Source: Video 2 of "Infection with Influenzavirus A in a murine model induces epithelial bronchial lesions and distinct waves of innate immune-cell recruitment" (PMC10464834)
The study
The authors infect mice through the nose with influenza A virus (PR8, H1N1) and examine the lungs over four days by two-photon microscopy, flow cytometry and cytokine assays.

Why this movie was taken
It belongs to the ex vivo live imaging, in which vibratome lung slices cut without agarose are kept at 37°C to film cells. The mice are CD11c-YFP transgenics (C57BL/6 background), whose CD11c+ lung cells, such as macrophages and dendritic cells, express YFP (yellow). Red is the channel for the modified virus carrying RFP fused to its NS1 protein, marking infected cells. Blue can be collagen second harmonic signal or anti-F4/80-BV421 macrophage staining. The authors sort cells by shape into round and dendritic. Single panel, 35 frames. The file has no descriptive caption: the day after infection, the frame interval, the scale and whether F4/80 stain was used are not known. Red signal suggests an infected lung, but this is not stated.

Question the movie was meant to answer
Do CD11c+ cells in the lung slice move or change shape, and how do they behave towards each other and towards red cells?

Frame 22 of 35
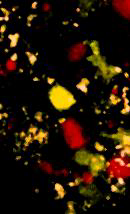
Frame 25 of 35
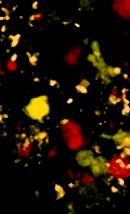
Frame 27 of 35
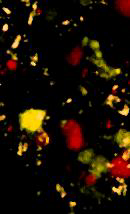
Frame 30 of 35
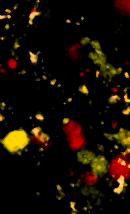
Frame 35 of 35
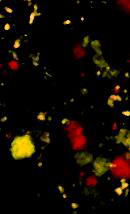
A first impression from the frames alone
A granule cluster behaves like an otherwise unseen cell: it gains RFP, rounds into a ring and falls apart. The granules stay together as a cell-sized group and keep rearranging into arcs and rings from the first frames. Small RFP bodies lie nearby in frames 22-25, diffuse RFP lies among the granules in frames 25-26, and in frames 27-28 part of the cluster is a compact ring around an RFP-positive core. The ring opens in frames 29-31, disperses in frames 32-34 and is a faint remnant by frame 35. Inference: the granules may be vesicles of a cell with little or no YFP, such as a granule-laden phagocyte that took up RFP debris or an infected cell that is dying. This would be the movie's best candidate for RFP uptake, by a different cell from the one being followed. Fading and a depth shift could also explain the loss.

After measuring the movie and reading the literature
Faint red signal briefly fills lung granule ring
In one film of a mouse lung slice, a faint red signal appeared once inside an already existing ring of bright granules for about four frames, just as a bright immune cell reached it, but whether anything was swallowed or died cannot be told from the movie.

What cannot be tested comes first. There is one plane, no membrane or death marker, no raw channels and no control film, so uptake, an unseen cell and its death cannot be decided. This is 1 event in 1 of 2 movies.

A patch of bright, broadly coloured granules sits beside a large red, infected-looking cell while a strongly YFP-positive round cell moves down onto it. The first reader proposed a hidden cell that gains viral red, rounds into a ring and disintegrates.

The red gain is real. At the ring centre red excess was 7-25 in frames 1-26, 46-59 in frames 27-30 and 12 by frame 32, against a falling field. It is also locally unusual: once places beside lasting red bodies are excluded, it is the only granule-rich site where red rises by more than 30 for four frames. Before that exclusion there were six such sites, or four after drift correction.

The rounding is not supported. A ring or hook of granules round a darker core scores highly at the same place in 24 of 26 earlier frames, and is plain by eye in frames 6-7 and 9-11. The score is permissive. What is new at frame 27 is red within it. The ring does open: 1 of 6 frames scores highly in frames 30-35.

Red peaks at other points of the patch in frames 25-26, within the ring in 27-30, and by frame 34 lies about 10 pixels from the remaining granules. A red body passing through, over or under the patch fits this best, at about 50%. Against it, red and granules share a centre to about 3 pixels in frames 27-29, and the peaks split in frames 26 and 31, so one moving body is inferred. A granule-laden cell that briefly held red material remains possible, about 18%.

The loss is confounded. Field red fell from 67.6 to 19.0, the YFP cell covers much of the left half, and the right half lost 66% while five control patches changed by -90 to +42%.

The YFP cell came within about 10 pixels of the ring centre at frame 26, as red arrived. With one event this is a coincidence in time, not a cause. Granule-like blue pixels inside that cell did not rise, a weak test.

The paper does not report the event. The nearest film opened, Color-flu, shows macrophages attached to or moving round infected lung cells. What remains new is one unexplained overlap, worth depth stacks and a membrane label.

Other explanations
1) YFP-low granule-laden cell that took up red material: about 18%. For: lasting cell-sized cluster, pre-existing ring that could be a vesicle-lined pocket, co-centred red, local rarity. Against: no outline at 2.5x gain; red lasts 4-5 frames and then lies off the granules.
2) Dying infected cell: about 5%. For: ring opens and granules are lost late. Against: core not red for 26 frames; loss confounded by fading and covering.
3) YFP cell contact displaces or collects granules or brings the red: about 15%. For: its edge comes from 19-22 px to 10 px of the core at frame 26, 1 event; the left half disappears beneath it. Against: granule-like blue pixels inside it do not rise (8-22 after frame 27; 11-62 before), a weak test since blue fades and the cell is near saturation.
4) Depth/focus change or image compression alone: about 12%. For: colour is blocky; field fading; one plane. Against: innermost red halo of the YFP cell only 1.7-4.3 in frames 10-13 and 15-25; the rise is local, and survives drift correction.

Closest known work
Nearest: PMC4389232 (opened): two-photon film of influenza-infected mouse lung; CD11b+ macrophages attached to or moving round reporter-positive, sometimes blebbing epithelial cells. Same: phagocytes near infected cells in live lung. Different: no granule ring filled by viral red. PMC10464834 (opened): same movie, general contact statement only. PMC5589842 (opened, passages): many phagocyte types carry NS1-Venus by flow cytometry, no such film. PMC5624992 (opened, passages): review of macrophage and neutrophil engulfment of influenza-infected cells. PMC8973892 (abstract only): autofluorescent granules in microglia. What is left as new is one unexplained overlap.

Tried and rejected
Unmasked red and granule counts (contaminated by the YFP cell). First ring score (not discriminating) replaced by core-contrast score, still permissive. 317 transient red events in a check (dominated by early fading). My claim that red arrivals are common, withdrawn after a check: the others lie by lasting red bodies. YFP halo and global gain step as sole causes. In Video_1 the gain step does explain the hits.

